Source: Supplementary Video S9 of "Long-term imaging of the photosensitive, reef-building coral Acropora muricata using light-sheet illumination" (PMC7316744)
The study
The authors build a wide light-sheet microscope for small living colonies of the coral Acropora muricata, and test how polyps, coral tissue and the symbiotic algae (zooxanthellae) embedded in the tissue respond to different levels of blue excitation light.

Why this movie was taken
It is a tracking analysis of zooxanthellae from a longer recording of a polyp, imaged as continuous sequential z-stacks with 488 nm light at 9.2 mW/cm2, the low irradiance used for long recordings. No dye is added: the grey signal should be the algae's own chlorophyll autofluorescence. Single algae were tracked with the FIJI plugin TrackMate. Magenta circles appear to be the detected algae, and the coloured lines their tracks; the colour bar gives displacement, from blue (0.0 µm) to red (13.2 µm). Single panel; the printed clock runs from 0.0 to 5.9 h, over 134 frames. There is no scale bar in the frames shown. The views are probably maximum projections, but this is not stated for this movie.

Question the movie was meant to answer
Do individual zooxanthellae change position within the coral tissue during hours of continuous imaging at this irradiance, and if so, how far and where?

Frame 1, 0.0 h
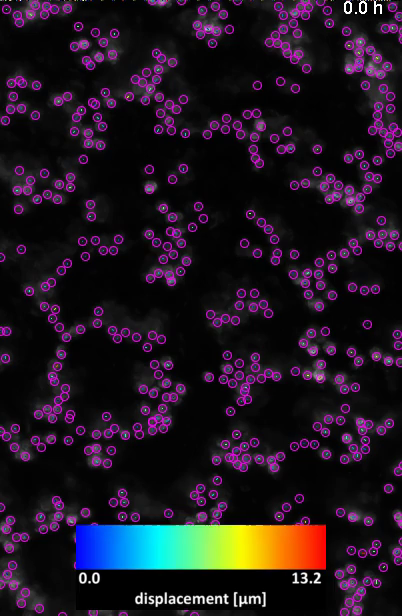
The coral houses its zooxanthellae, photosynthetic dinoflagellates, inside cells of its gastrodermis, the inner layer lining the gut cavity. From other work, each alga sits in a host membrane compartment, the symbiosome, as a round cell without flagella, roughly 10 µm across. It passes sugars and other photosynthate to the host and receives inorganic carbon and nitrogen. An alga confined this way probably cannot swim, so any shift would more likely come from host tissue contracting or stretching, host cells rearranging, algal division, or expulsion. The experiment asks whether hours of low blue light leave the algae in place. Neighbours moving together would point to the tissue, and one alga moving alone to a local event.

The wider recording of the same colony places this field beside an expanded polyp, so the tissue is probably coenosarc, the living sheet between polyps. At the start, several hundred detected algae form clusters and single-file chains, some curving around areas with few or no algae. Chlorophyll signal is uneven, with hazy patches probably from algae lying deeper. The tracks are still mere specks, as expected before any time has passed. Most fall in the lower half of the scale and a few higher; since nothing has yet moved, these values probably summarise each whole track, so they are not evidence of movement now.

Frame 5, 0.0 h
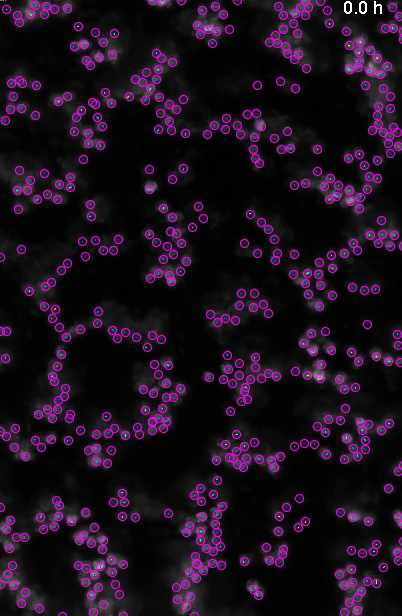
The zooxanthellae have not moved: every cluster and chain keeps its arrangement, and the clock still reads 0.0 h. This is the opening time point held on screen, so it cannot yet show that the host tissue holds its algae steady.

The many algae that seem to appear in the lower part of the field were there all along, hidden by the displacement scale. They are neither newly divided cells nor arrivals from elsewhere in the tissue. They extend the same patchy pattern, with two dense, elongated groups and a few smaller ones separated by alga-poor gaps. The gastrodermis therefore seems to carry its symbionts unevenly across the whole imaged area. In the wider recording of the same colony, fluorescence from the host itself continues through these gaps at roughly two-thirds of its strength around the algae, so most gaps are probably living tissue with few symbionts rather than missing tissue.

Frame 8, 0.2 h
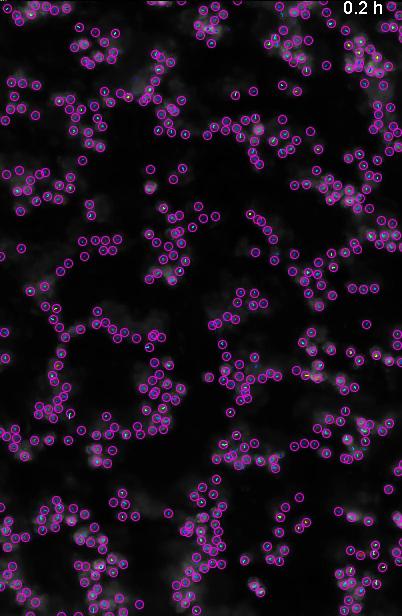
Most zooxanthellae stay put over these first minutes, as expected if the host gastrodermal cells hold them firmly. Almost every cluster keeps its layout, including the ring around the large alga-poor area, and most tracks are no more than dots.

One patch is different. A chain of algae bordering an alga-poor gap, together with the sparse algae just beyond it, has shifted toward that gap by less than the width of one detection circle. Most of the shift comes early and then slows, while the algae across the gap hardly move. Because these neighbours move the same way, the host tissue probably carries them, through a small local contraction or the settling of a fold. Separate rearrangements of each alga are less likely, and movement of the whole colony would have carried every group along.

Scattered algae that seem to join or leave chains probably reflect changing detection rather than division or expulsion, since several come and go between neighbouring time points.

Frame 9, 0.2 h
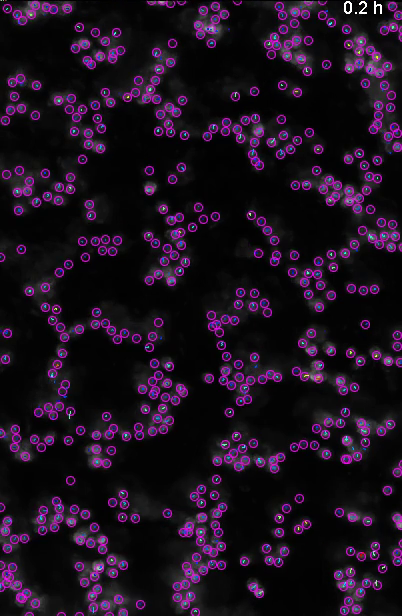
Host tissue still holds nearly all the zooxanthellae in place, but a second small patch now shifts. Along one side of the ring around the large alga-poor area, a cluster and the chain beside it move together along the rim by about a quarter to a half of a detection circle, while algae further along the rim in both directions barely move. One alga at the inner edge of this patch carries a longer, straight track along the same direction.

As with the earlier patch, shared direction among neighbours suggests that gastrodermal cells are carrying their algae, probably through a slight local contraction or fold adjustment, rather than algae migrating independently.

Several tracks here stop, leaving fragments beside untracked circles, so the software probably lost some identities and the largest shifts are uncertain. The isolated new circle in an alga-poor gap has no clear chlorophyll signal, so it is not evidence of expulsion.

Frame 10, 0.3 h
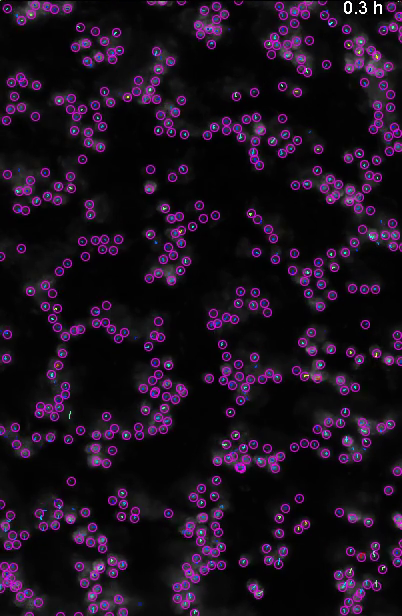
The host tissue now shifts a third patch. A cluster across the wide alga-poor gap from the large ring moves toward the ring by about a third to half of a detection circle. Algae at the ring's near corner follow in the same direction by a smaller amount, while those just above them on the ring's side shift slightly the opposite way, so this stretch of tissue appears to shorten. The cluster next to the moving one, the far side of the ring and most of the field hardly move.

Graded, shared displacement fits gastrodermal cells carrying their symbionts in a local contraction or a folding or tilting of the tissue. Contractile fibres of the host's epitheliomuscular cells are a plausible driver, though nothing here labels them.

The ring alga with the long straight track is no longer detected and its track is left behind. Because several neighbours also gain or lose circles, lost detection is likelier than expulsion.

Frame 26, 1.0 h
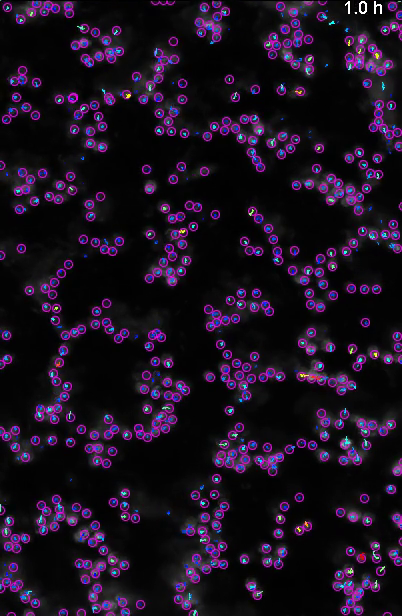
The host tissue still holds nearly all its zooxanthellae after an hour of illumination. The clusters, chains and large ring keep their arrangement, and most tracks have grown into small tangles that double back. Such wobble fits algae riding on living, slightly contractile gastrodermis better than algae travelling through it.

The clearest lasting change is in the chain beside the small cluster that lies to one side of the ring. Its two algae with the most strongly displaced tracks have moved about half a detection circle toward that cluster since 0.3 h, making nearly one circle since the start, while the cluster itself hardly moves. The tissue between them has therefore probably shortened or folded slightly. It could also have tilted in depth.

At about 0.8 h a dense, strongly fluorescent mass of algae, with a blurred patch beside it, lies over the groups above the ring. It is present at one time point only, absent about three minutes before and after, and the residents beneath it reappear in place. It lies well away from the polyp's tentacles in the wider recording, so it is probably a free clump drifting over the tissue.

The ring alga that lost its circle earlier is detected again beside its old track, so it was not expelled. Other solitary algae have lost their circles and left short tracks, which may be detection failures.

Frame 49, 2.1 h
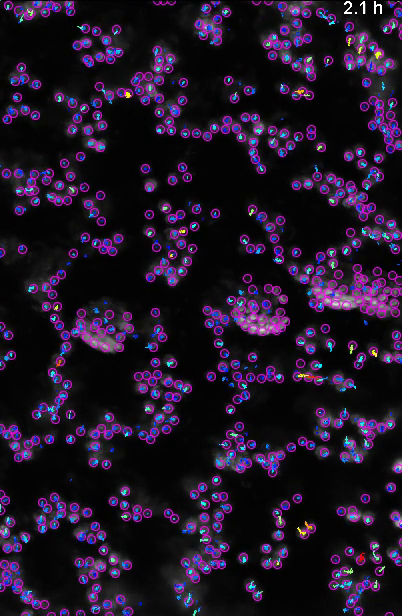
Dense masses of zooxanthellae repeatedly cross the imaged volume while the tissue below stays put. They appear at about 1.4, 1.7 and 1.9 h, and now three lie in a rough row at 2.1 h, over the ring's upper rim, the small cluster across the gap and the tissue beyond. Each visit occupies a single time point, far too brief for algal division, and the new detections carry almost no tracks. The 1.9 h visitor is a rounded body about six detection circles across, covered in closely packed algae. In the wider recording of the same colony, the masses are separate from the polyp's tentacles and add little host fluorescence, in about the same proportion as loose single algae. They are therefore probably free clumps, such as expelled pellets or detached alga-filled tissue, carried over the surface by water or cilia. Because each time point spans a whole stack, the row of three could be one body caught at several depths as it drifted. Where they come from, and whether light prompted them, is not shown.

Elsewhere the gastrodermis still holds its algae: clusters and chains persist, and tracks have mostly thickened into local tangles. Residents that vanish beneath the masses are probably obscured, so their lost detections are not evidence of expulsion. Chlorophyll signal and background step up together across the field at 1.4 h, an imaging change rather than algal brightening.

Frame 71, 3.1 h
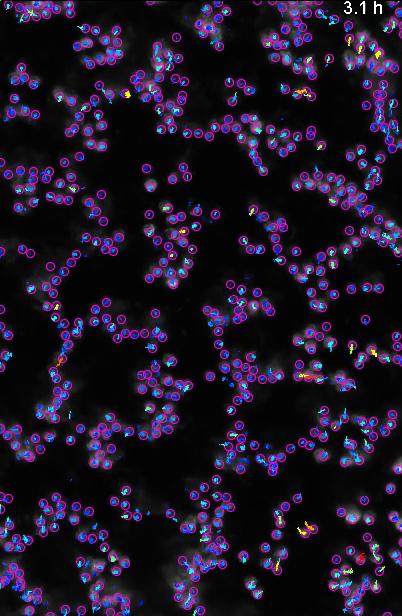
The dense masses of zooxanthellae are gone, and the resident algae beneath them are exposed again, essentially where they were. The ring's upper rim, the small cluster across the gap and the tissue beyond recover their chains, many with only short tracks. The visit therefore neither swept symbionts away nor left a deposit. The row of three had already left by the next time point, within about three minutes. So abrupt an exit, with no lasting change below, fits a free body or bodies drifting over the tissue and weakens the idea of a fold of this same tissue.

From about 2.7 to 3.0 h, a few strongly fluorescent algae or very small clumps also lie among the chains in the upper part of the field, at a different place at each time point and without established tracks. They are probably loose cells in the water or in mucus, since resident neighbours stay still.

Elsewhere the gastrodermis keeps its algae in place after three hours, and the most displaced tracks have barely lengthened. Cumulative light exposure has thus produced no visible widespread loss or migration, consistent with host tissue that moves but retains its symbionts.

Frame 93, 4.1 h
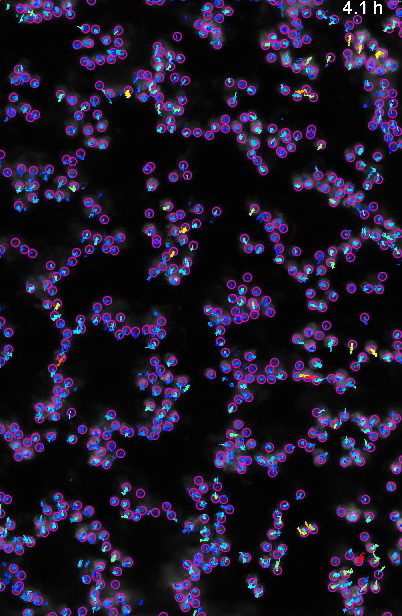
A compact mass of densely packed zooxanthellae wanders over the tissue from about 3.3 to 3.6 h. It is seen at eight consecutive time points, each time in another place, shifting by roughly nine to eighteen detection circles in about three minutes and doubling back, while staying about six circles across for most of that time. This is probably one free, rounded body carried by currents. The wider recording shows it detached from the polyp, so it is not a tentacle tip. Rounded masses lying end to end appear at 3.7 h, and another at about 4.0 h over the small groups below the large ring, with a fainter patch beside it; each lasts one time point. The algae in them carry almost no established tracks, and the residents beneath reappear where they were, so this was neither proliferation nor gathering. Whether the bodies are expelled pellets or detached alga-filled tissue is not shown.

The gastrodermis otherwise keeps its symbionts in place. The ring, chains and alga-poor gaps persist, and the most displaced tracks have hardly grown since 3.1 h. Below the ring's right side, one cluster now gives stronger chlorophyll signal and more detections, several beside existing tracks. Host fluorescence rises there too in the wider recording, so the tissue has probably tilted or folded slightly, bringing resident algae into better view, rather than the algae dividing.

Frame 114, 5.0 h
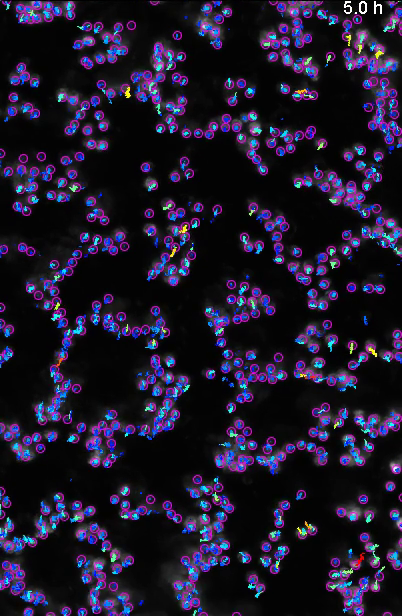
The host gastrodermis still holds its zooxanthellae in place after five hours. The ring, chains and alga-poor gaps keep their layout, and most algae have only thickened their local tangles. In the cluster above the large ring, two of the longer tracks have lengthened slightly, and a couple of algae on the ring's upper-right rim now carry moderately displaced tracks. Such small, local drift fits tissue slowly reshaping and carrying its symbionts, though independent movement of a few algae cannot be excluded.

No large mass crosses the field in this interval, but small loose clumps do. Several appear singly between about 4.4 and 4.6 h, one of them beside the small cluster across the gap from the ring. At about 4.9 h a compact, strongly fluorescent clump of roughly four algae lies in the alga-poor gap below the ring's right-hand neighbours, and is gone by the next time point. These clumps carry no established tracks and leave the resident algae undisturbed. They are probably free algae drifting past, since the polyp's tentacles do not reach these places in the wider recording. Neither their source nor any loss from the tissue is visible.

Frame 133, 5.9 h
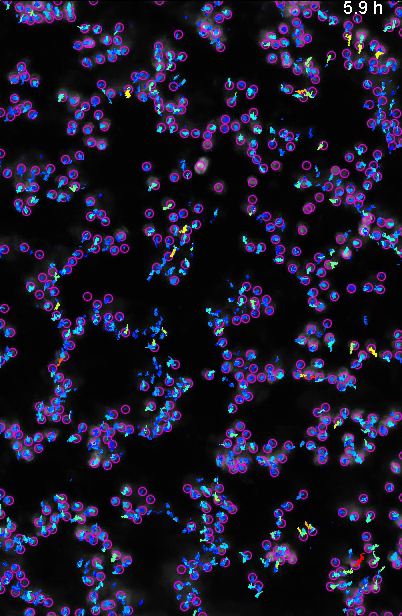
Loose zooxanthellae become frequent from about 5.1 h, above a gastrodermis that still holds most of its own. Small, strongly fluorescent clumps and single algae show up at nearly every time point, many in the upper right of the field, in different places and without established tracks. One clump of about six to nine algae behaves differently: from 5.4 h it hovers near the same alga-poor gap toward the lower right, shifting back and forth by a few detection circles but not leaving. It is perhaps held in mucus. A larger mass crosses the lower edge once, at 5.8 h. From other work, even unstressed Acropora muricata releases some algae (PMC4262390), but no alga is seen leaving its host cell here, so the increase could be expulsion or algae carried in from elsewhere.

Several resident groups lose detections and leave tracks behind, notably along the ring's right side. The chlorophyll there dims, partly recovers at 5.4 h, then dims again. In the wider recording, host fluorescence dims with it, in a band leading out from the polyp. The polyp or drifting material has probably shaded the light sheet, or the tissue has tilted; selective loss of algae would not dim the host.

The longest tracks have barely grown. On a scale topping out at 13.2 µm, roughly one algal diameter, tracked algae mostly stayed local over six hours.

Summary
The coral houses zooxanthellae in its gastrodermal cells, from other work inside symbiosome membranes and without flagella, so they probably move mainly when host tissue moves. The field is tissue beside an expanded polyp, probably coenosarc. Over 5.9 h of low blue light, it kept its symbionts in much the same clusters, chains and ring around alga-poor gaps. At 0.2–0.3 h, small patches shifted together, mostly by up to half a detection circle, suggesting local contraction or folding. By 1.0 h most tracks were tangles that doubled back, and later growth was slow. Dense algal masses crossed the field repeatedly, at about 0.8, 1.4, 1.7, 1.9 and 2.1 h, from 3.3 to 3.6 h, and at 3.7, 4.0 and 5.8 h, most for one time point only. They are detached from the polyp in the wider recording, so they are probably free clumps, and the residents beneath reappeared in place. Loose clumps and single algae became frequent from about 5.1 h. Some residents lost detection late, notably on the ring's right side, where host fluorescence dimmed too; shading or tilting is likelier than loss, and no alga was seen leaving its host cell.

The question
Partly answered. Individual zooxanthellae do change position, but mostly locally: comparing 0.0, 1.0, 4.1 and 5.9 h shows the same layout with mainly short, doubling-back tracks. The scale tops out at 13.2 µm, roughly one algal diameter. The largest displacements are scattered: on the ring's left side, in the chain beside the small cluster across the gap, and in groups toward the lower right. The shared shifts at 0.2–0.3 h point to host tissue carrying its algae. Algae that drift far between time points cannot be tracked, so the scale describes retained algae only. Lost detections and probably projected depth limit precision, and without a dark or brighter-light comparison, any effect of irradiance remains untested here.

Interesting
1. Free-looking algae become commoner late. Small untracked bright objects number between 4 and 14 in each roughly one-hour interval up to 5.0 h, then about 70 in the last 0.9 h. This could mean rising expulsion, or currents carrying algae from elsewhere; one hovering clump is counted many times. I am fairly sure of the increase but unsure of its cause. Counting free algae under dark, low and high light, with faster imaging, would test it.

2. Rounded masses of packed algae, about six detection circles across, pass by. One wandered for about 20 minutes, covering up to eighteen circles between time points. They are not resident algae gathering, and not tentacles, because the wider recording shows them detached. They may be expelled pellets or detached alga-filled tissue; several in a row may be one body caught at different depths. I am fairly sure they are free but unsure what they are. Faster single-plane imaging, and collecting and staining them for host cells, would tell.

3. Some displacement comes early, then slows: the two most displaced algae in the chain beside the small cluster had made about two-thirds to three-quarters of their shift by 1.0 h. Tissue may relax after mounting or light onset. I have low confidence, because other tracks keep growing. Delaying illumination after mounting, and testing neighbours for shared motion, would separate these explanations.

